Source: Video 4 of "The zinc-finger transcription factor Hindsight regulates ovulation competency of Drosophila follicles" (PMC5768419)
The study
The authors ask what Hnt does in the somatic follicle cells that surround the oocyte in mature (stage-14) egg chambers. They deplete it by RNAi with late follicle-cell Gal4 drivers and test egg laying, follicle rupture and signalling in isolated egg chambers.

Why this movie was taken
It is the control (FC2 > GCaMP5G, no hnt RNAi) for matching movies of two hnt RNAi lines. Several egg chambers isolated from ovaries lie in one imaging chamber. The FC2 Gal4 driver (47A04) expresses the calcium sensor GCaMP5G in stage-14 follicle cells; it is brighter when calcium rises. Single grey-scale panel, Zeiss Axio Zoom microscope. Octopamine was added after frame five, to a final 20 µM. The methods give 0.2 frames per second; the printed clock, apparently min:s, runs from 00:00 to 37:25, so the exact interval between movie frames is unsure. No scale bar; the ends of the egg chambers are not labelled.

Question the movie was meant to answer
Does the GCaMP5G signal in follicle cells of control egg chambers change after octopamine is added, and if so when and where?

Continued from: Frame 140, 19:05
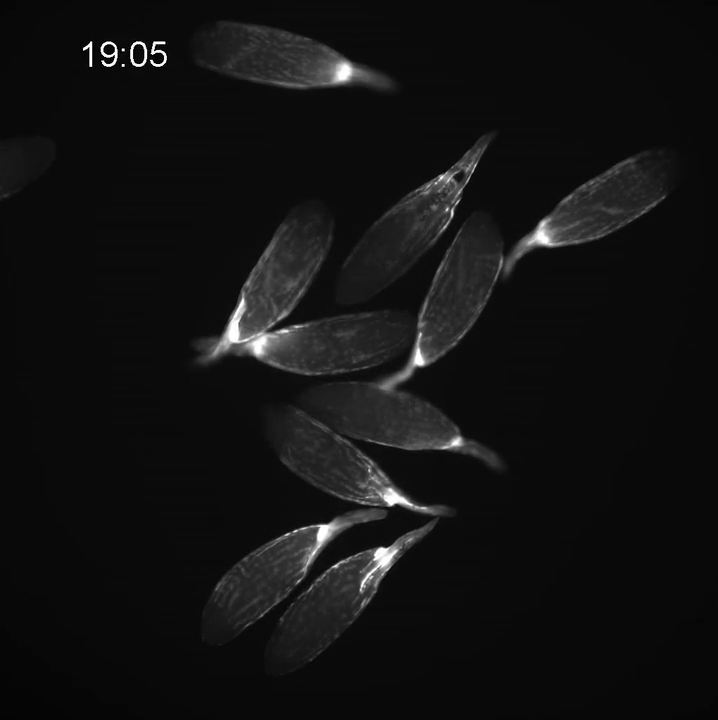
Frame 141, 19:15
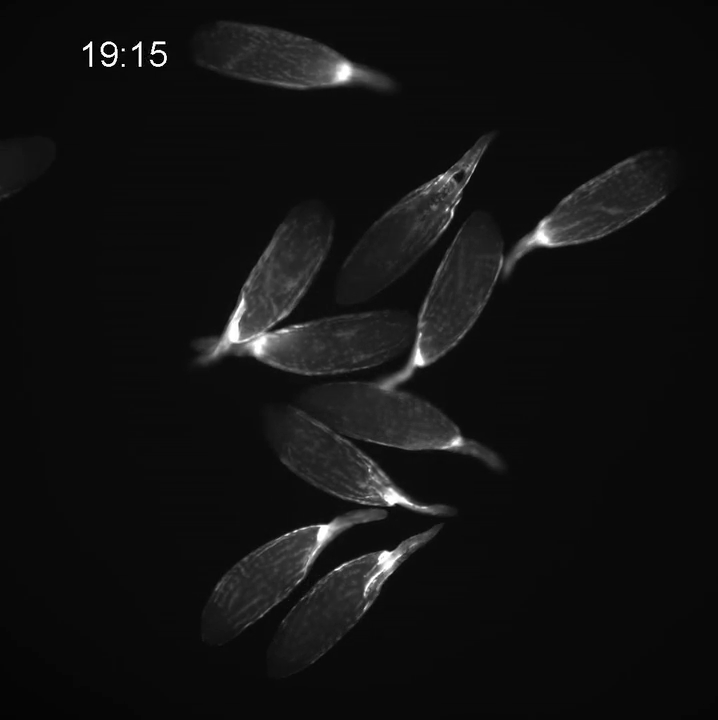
Calcium in the follicle cells stays on its plateau over these 10 s, with GCaMP5G essentially unchanged in the other chambers. The only clear change is a movement of the lowest chamber: its appendage tip, which lay almost against a neighbour's, separates from it, while its base and presumed posterior end shift in nearly the same direction. Because the whole egg moves with its follicle layer, without shortening, this is probably a release of contact or drift rather than the layer sliding over the egg. Small contractions could have helped free it, but nothing here shows them.

The bright strands beside its base also look slightly rearranged, which a small roll of the chamber explains better than a new calcium rise, since the rest of its body does not brighten. The upper central chamber keeps its dim presumed posterior without further advance, and no layer shows a clear rupture.

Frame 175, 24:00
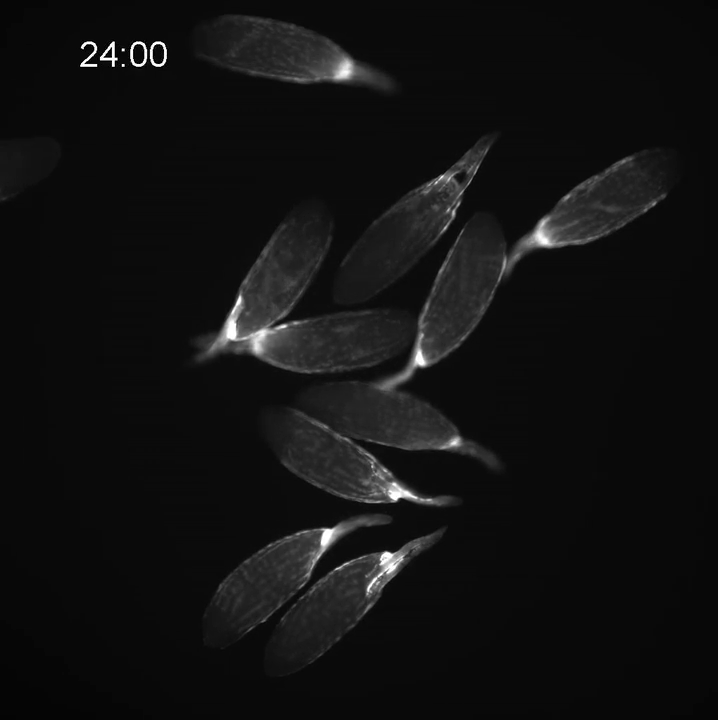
The follicle cells' calcium plateau is slowly running down, almost 20 minutes after the response became widespread. GCaMP5G fades across these five minutes, with no new shared rise: streaks soften along the body of the lower-left chamber, and the bases of the top and horizontal central chambers dim. Before the hormone took hold, resting signal faded by up to about 5% in three minutes, so bleaching probably accounts for part of this; the larger losses, near a fifth in the upper-left body, suggest that calcium is falling too as Oamb signalling weakens or stores empty. The middle lower chamber even gains a little, so follicles still differ.

In the upper central chamber, the strands toward the appendages also thin, while the boundary with its dim presumed posterior does not advance. This further weakens my idea of early rupture there; a local fall in calcium fits better. The fully visible layers remain closed around their eggs. In the chamber cut off by the field edge, the smooth rounded egg tip has crept farther into view while the bright margin of its sheet lies farther behind the tip; a slowly opening layer or drift with fading signal could do this.

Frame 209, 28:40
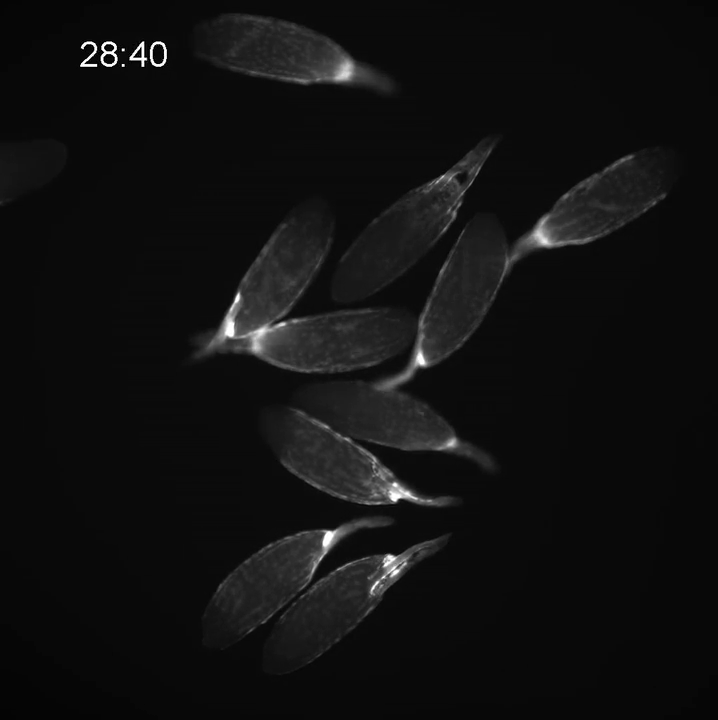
The follicle layer of the chamber cut off by the field edge appears to be opening. Its smooth, dim egg tip keeps moving into view while the bright margin of its cell sheet withdraws the other way, so the sheet lags more and more behind the tip; by 28:40 about a third of an egg length looks uncovered. Opposite movement of egg and sheet favours sliding over drift, though the margin is also fading. In other ex vivo work, rupture begins at different times in different follicles and starts very slowly (PMC4608792).

Elsewhere the calcium plateau keeps running down, with no new shared rise or travelling wave. GCaMP5G softens along most bodies and at several appendage bases, including the strands beside the lowest chamber's base. Falling Oamb signalling, emptying stores and bleaching could all contribute; bases and nearby strands remain brightest.

The smooth-bodied chamber loses its remaining texture over the presumed posterior half, and toward 28:40 its appendage base starts to shift backward, which may be an early sign of movement in its layer. The upper central chamber's dim presumed posterior does not expand, and the lowest chamber shifts slightly as a unit, as drift would produce. The other layers remain closed.

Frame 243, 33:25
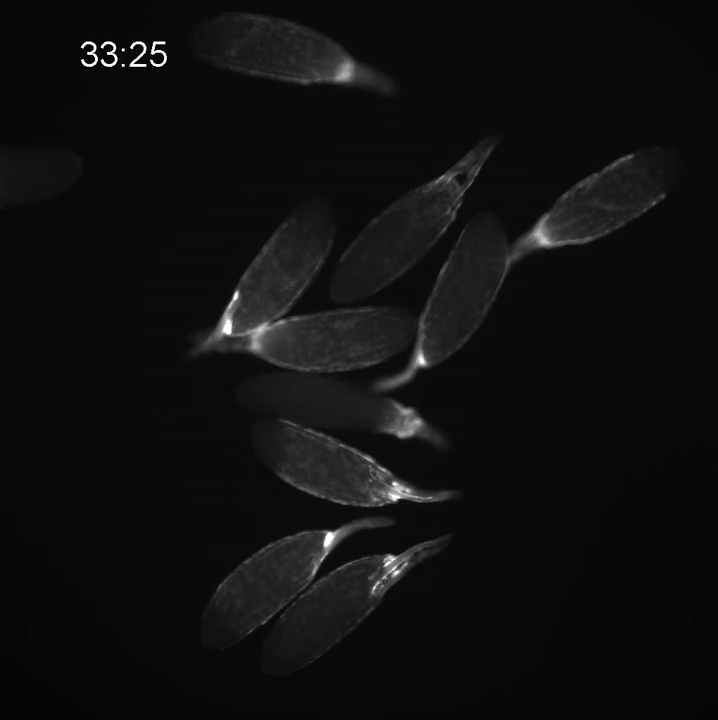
The follicle layer of the smooth-bodied chamber has ruptured, and its cells have been pulled toward the appendages. From about 29:30 its base and egg tip shift backward while the posterior edge of the GCaMP5G-positive sheet moves forward. The edge lies just past mid-body by 31:05, about 70% of the way to the appendages by 31:55 and about 80% by 32:25; the sheet then packs more slowly into a crumpled collar at the appendage base by 33:25. The smooth, dim egg behind it is apparently bare. This supports the anterior-posterior assignment and matches known rupture, in which Mmp2 activity opens the posterior layer and the remaining sheet starts slowly, then moves faster (PMC4608792). Contraction or stored tension in the follicle cells probably drives the retraction, and the egg jumps backward near 31:30, nudging its neighbour.

The collar brightens strongly, partly because many cells are bunched together, though calcium may also rise in them. This follicle's calcium rise had been about as large as its neighbours', so the size of the rise did not predict which follicle would rupture by now. The chamber at the field edge continues to show more smooth egg. The other layers remain in place as their calcium slowly falls.

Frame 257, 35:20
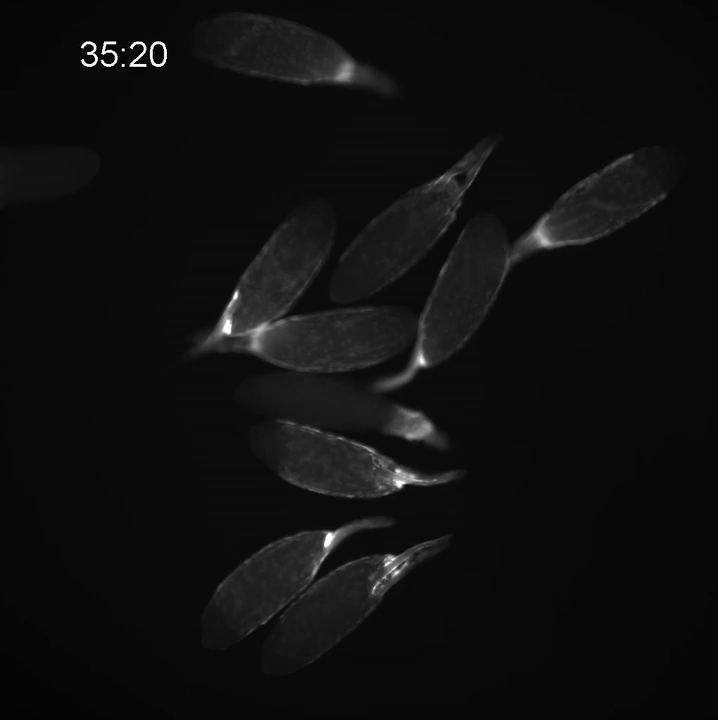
The ruptured follicle's cell layer has passed from fast retraction to slow compaction. Its crumpled collar becomes a smoother, rounder, more evenly bright cap and creeps a little farther onto the appendages, while the bare egg behind it barely moves. Most of the stored tension has probably been spent, leaving residual contraction to pack the cells together. GCaMP5G stays high in the cap, but crowding of cells still cannot be separated from raised calcium.

A second egg is emerging in the chamber cut off by the field edge. It slides into view at an increasing speed, smooth and dim, and the bright margin of its cell sheet has left the visible part, so well over half an egg length is now free of labelled cells. A retracting layer pushing the egg out fits this speeding-up better than drift.

The neighbour whose appendages once met two others tilts gradually, its appendage end swinging toward the ruptured follicle; its layer turns with the egg, so rolling or drift fits best. Its posterior tip lies dim beyond the edge of the bright sheet, but that edge does not clearly retreat. Elsewhere, follicle cells keep their weakened calcium plateau.

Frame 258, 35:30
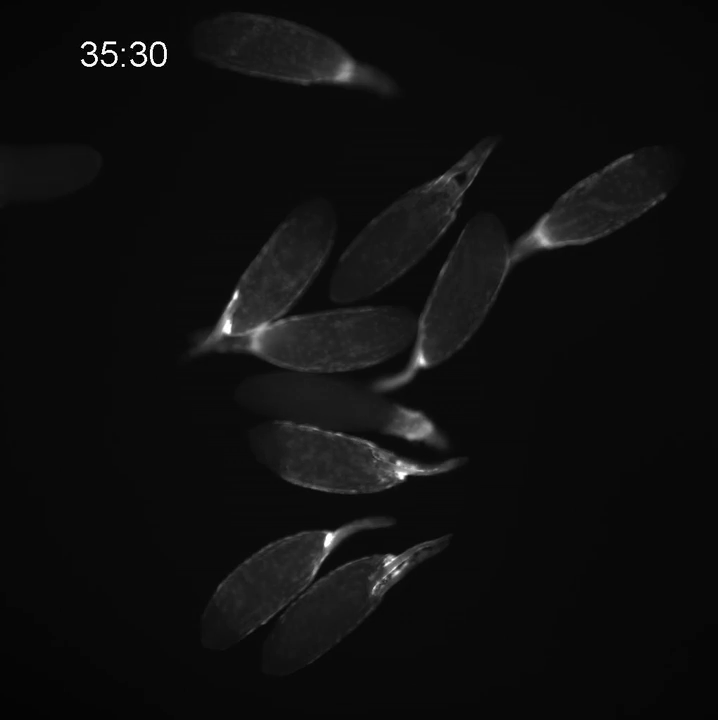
The follicle layer next to the ruptured one still encloses its egg, although the whole chamber swings quickly. In 10 s its appendage base and stalk tip move toward the ruptured follicle by similar amounts while its posterior end stays nearly in place, so the chamber pivots about that end. The bright strands and ring-like gap beside the base travel with the egg, and the GCaMP5G-positive edge near the posterior does not retreat, so the cells are not sliding over the eggshell as they did in the ruptured follicle. The swing is abrupt compared with the earlier gradual tilt, which suggests sudden release of a contact, perhaps helped by a small uneven contraction in the layer. Slightly changed speckles on the body fit a small roll better than new calcium release.

The ruptured layer's cap keeps its shape and brightness, so any remaining compaction is slow. Other follicle cells hold their weakened calcium plateau.

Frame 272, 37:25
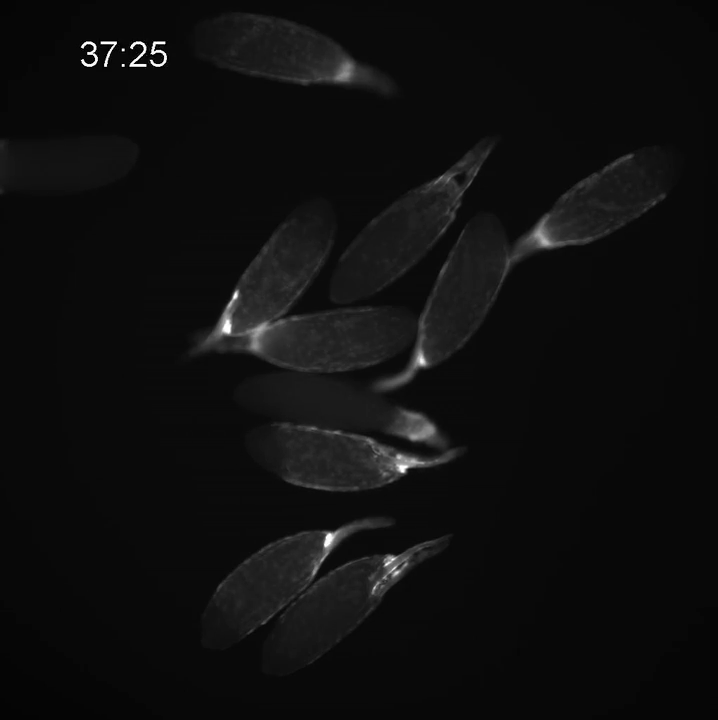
A second follicle has ruptured: the chamber cut off by the field edge is extruding its egg. The smooth, dim egg slides in fast, and by 37:25 more than three-quarters of an egg length is free of labelled cells. The bright rim of the withdrawn follicle layer now appears at the field edge as two bright shoulders around the egg and travels in behind it, while the egg tip moves farther than the rim. The layer therefore slides off the egg, as in the first ruptured follicle, and probably pushes it out by contraction or stored tension.

The layer beside the first ruptured follicle does not clearly open. Its dim posterior tip moves out very slightly while the bright sheet and its speckles stay in place, a change so small that continued tilting could explain it.

The first ruptured layer's cap stays compact and nearly still. Other layers remain closed; several bodies are now close to their resting signal, after some bleaching, while the appendage bases remain brightest. Overall, octopamine raises calcium in control follicle cells within minutes, and rupture follows much later in at least two chambers; the movie shows their order, not that calcium caused it.

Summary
Stage-14 follicle cells enclose the egg in a single layer. In other work, octopamine activates their receptor Oamb, raising calcium and helping Mmp2 open the posterior layer (PMC4608792). Here GCaMP5G was mostly dim before octopamine (00:00-00:20), apart from local flickering, which alone continued until about 04:25. Calcium then rose in several chambers by 05:15, in nearly all by 06:05, and peaked near 06:35-07:50 at close to three times resting signal in every whole chamber. It spread as a brief front from the appendage end in the upper central (05:05-05:30) and lowest (06:20-06:45) chambers, and in merging patches in others. Most chambers then fell and rose together, with lows near 08:40 and 12:30 and smaller highs near 10:15 and 13:30-15:00, before a slow decline. A chamber with a smooth, evenly lit body ruptured: its layer withdrew from the posterior between about 29:30 and 32:25 and packed into a cap on the appendages. The chamber at the field edge opened gradually from about 24:00-28:40 and was extruding a mostly bare egg by 37:25.

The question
Yes. GCaMP5G rises in the follicle cells of control chambers after octopamine. The movie answers "whether" and "when" fairly clearly and "where" only partly. The change begins near 05:00 and is general by 06:10, with the lowest chamber following by 07:20; similar work reports a rise at about six minutes (PMC4608792). Signal is strongest at the appendage bases and spreads along every body, while posterior tips look dim, perhaps partly from focus. By 37:25 several bodies are back near their resting signal, part of that fall probably being bleaching, but bases remain raised. The delay may include hormone mixing. With no vehicle control and a short baseline, attribution to octopamine rests on timing and near-synchrony. In the matching movie of one hnt RNAi line the rise is much smaller, about 1.2-1.5-fold in the chambers measured, and no layer ruptures, which fits a need for Hnt but is one movie with its own display scaling.

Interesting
1. Chambers lying apart fell and rose together about every three to four minutes, with shrinking swings. They may share a start time, a signal in the bath or a common disturbance. The pattern is clear in about seven of ten chambers, its cause is not. Test: image single chambers under steady perfusion, with staggered octopamine and stores emptied by thapsigargin.

2. The size of the calcium rise did not predict rupture: the first clear rupture came from a chamber with an ordinary rise, and it began slowly, then sped up. Calcium is needed in other work, since chelating it impairs octopamine-induced rupture (PMC4608792), but maturity or Mmp2 activity may set the time, and tension or contraction may drive the retraction. Test: score GCaMP, in situ zymography and rupture time in many single follicles, with laser cuts and myosin inhibition.

3. Calcium fronts crossed two layers at roughly 10-25 µm/s, if a chamber is about half a millimetre long, and bases often led. The cells there could be more excitable, damaged or richer in sensor. The fronts are visible, though sampled only every 8 s. Test: faster ratiometric imaging with a membrane marker, a vehicle control, and Oamb or innexin knockdown.

